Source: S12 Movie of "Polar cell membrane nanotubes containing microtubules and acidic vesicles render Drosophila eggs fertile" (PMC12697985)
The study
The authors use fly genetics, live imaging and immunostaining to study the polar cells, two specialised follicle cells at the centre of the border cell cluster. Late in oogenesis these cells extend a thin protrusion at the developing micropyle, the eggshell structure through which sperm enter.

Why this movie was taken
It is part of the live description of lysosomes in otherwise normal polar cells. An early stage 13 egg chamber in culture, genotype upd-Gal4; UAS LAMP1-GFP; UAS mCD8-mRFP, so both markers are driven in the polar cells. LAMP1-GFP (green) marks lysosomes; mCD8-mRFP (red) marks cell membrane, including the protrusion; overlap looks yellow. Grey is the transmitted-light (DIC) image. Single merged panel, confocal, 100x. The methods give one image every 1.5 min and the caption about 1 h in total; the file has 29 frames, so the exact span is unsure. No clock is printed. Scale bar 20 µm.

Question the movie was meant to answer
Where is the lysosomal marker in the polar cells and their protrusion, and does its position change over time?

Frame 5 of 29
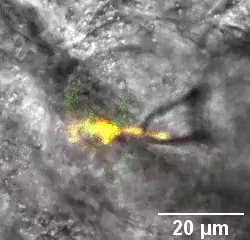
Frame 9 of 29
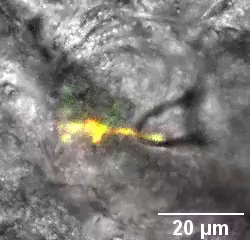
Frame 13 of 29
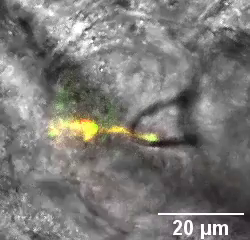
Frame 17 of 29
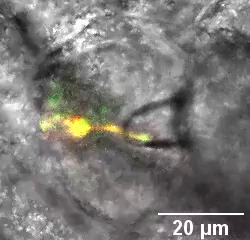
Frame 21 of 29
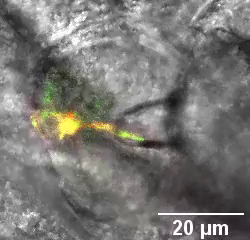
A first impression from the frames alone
Slow local gain of LAMP1-GFP near the tip, then an abrupt partial loss. Seen: the distal swelling becomes steadily richer in LAMP1 relative to mCD8 up to about frames 19-21. The middle patch keeps its balance, and no large cluster crosses the stretch between them. The distal signal then drops by about a fifth within one frame and does not recover. Known: lysosomes can move on microtubules, fuse with the plasma membrane or change acidity, and some LAMP1-GFP reporters carry GFP in the lumen, where acid quenches or degrades it. Inference: the distal process may load a lysosomal pool and then release or disperse it in a step, perhaps delivering enzymes to the sperm channel. If the GFP is luminal, the rise could instead be de-acidification of organelles already there. The step-like loss is unexplained, and a plane change remains possible.

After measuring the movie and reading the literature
Lysosome marker builds near tip, then drops
In one fly polar cell, a lysosome marker built up near the end of the thin process inside the forming sperm channel; its brightest spot then lay about 3 micrometres further back, and a fifth of the signal disappeared between two frames, but whether it travelled back or left the imaging plane could not be tested.

What could not be tested comes first. There is no z-stack, images are 1.5 min apart, and the cell body is saturated, so lost signal cannot be followed to its destination. The one mass balance possible went against simple return: the middle patch gained about 700 units while the neighbouring stretch lost about 4,100. All below is 1 event in 1 egg chamber.

The polar cell sends a thin process into the forming micropyle, and the authors propose that lysosomes carried along it help open the sperm channel. The first reader saw LAMP1-GFP build up near the tip and then drop. I checked this with S13, the green-only export of the same recording.

The build-up is seen. From frames 3-7 to 13-21, green in the outer process rose 26% while the membrane marker fell 11%. The middle patch kept its ratio, and saturation does not explain the rise.

The drop is seen too. Between frames 21 and 22 outer green fell 19%, the largest of 28 steps, while red rose 3%; green stayed low. What the first reader missed is where it was lost. By frame 21 the brightest spot lay about 3 µm further back, and the vanished signal was there; the tip itself did not fall at that step. Release at the tip is therefore poorly supported.

Backward displacement is my best reading, at about 0.42, only slightly ahead of a local shape or plane change at 0.36. Against displacement: the peak moves gradually in S13 but mostly in one jump in the merged file, and the centroid shifts only 0.7 µm; two maxima coexist at frame 21 and a small bump was already there at frame 17; red shows a bump at the same spot and a dip at the tip, and one distal bin refills at frame 22.

The sequence repeats in 0 of 3 other recordings. A gain alone is seen in 2 of 3; with JNK blocked almost no marker entered the process in the frames viewed. None is stage-matched.

The paper already reports tip accumulation, back-and-forth vesicles and possible recycling, and uses the lack of fading against exocytosis. What is left as new is a time course of one event, including one loss that the text does not mention. Two-way lysosome transport is well known in axons. Mechanism and function are untested. Fast z-stacks with photoconvertible LAMP1 marked in the tip would decide: marked signal reaching the body supports return, constant volume-summed signal through the drop supports a plane change.

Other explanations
1. Change of plane or process shape, about 0.36. For: single images, no z-stack described for this recording; red shows a bump at the displaced spot at frame 21 and a dip at the tip at frames 20-21, recovering at 22; the tip lies about 2 px farther out at 20-21 than at 19 and 22; frame 2 shows a one-frame bump in both colours at a similar place. Against: red total rises 3% at the step; DIC sharpness has no step; green stays low afterwards.

2. Exocytosis or rupture at the tip, about 0.07. For: loss within one frame, no recovery; acidic micropyle cone. Against: tip green did not fall at that step; loss was 2-3 µm further back. Authors argue against exocytosis.

3. Change of lysosome acidity, about 0.08. For: could give the slow ratio rise with little visible cargo; which side of the membrane carries the GFP was not established. Against: does not predict a displaced peak.

4. Bleaching, encoding or display artefact, about 0.07. For: slow red decline; compressed files; other steps of 0.10-0.13. Against: loss limited to one colour and one place, in both files.

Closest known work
PMC12697985 (opened) is nearest: same recording, tip accumulation and back-and-forth vesicles stated in words. Left as new: only the measured time course of one event, namely +26% green near the tip, a peak about 3 µm further back, and a 19% one-frame loss, which sits awkwardly with the statement that signal did not fade over time.
PMC9718525 (opened): LAMP1 organelles run both ways in mouse axons (2.37 µm/s out, 1.48 µm/s back); same marker, different cell, single fast organelles.
PMC3585007 (abstract only): zebrafish Jip3 mediates dynein-based retrograde transport of active JNK and lysosomes; link to JNK in polar cells untested.

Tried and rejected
Saturation as cause of the rise: rejected, clipping is early, in red, and conservative. DIC leaking into green: avoided with S13. Drift: tip and micropyle stay within about 4 px. Whole-field refocus: no DIC sharpness step at frame 22. Process width: green width at tip 1.25 to 1.22 µm across the step, uninformative. Not rejected: local shape or plane change, peak switching between two clusters. Not possible: mass balance to the body (saturated, leaves the S13 crop). Call limit reached, so no further test was run for this revision.

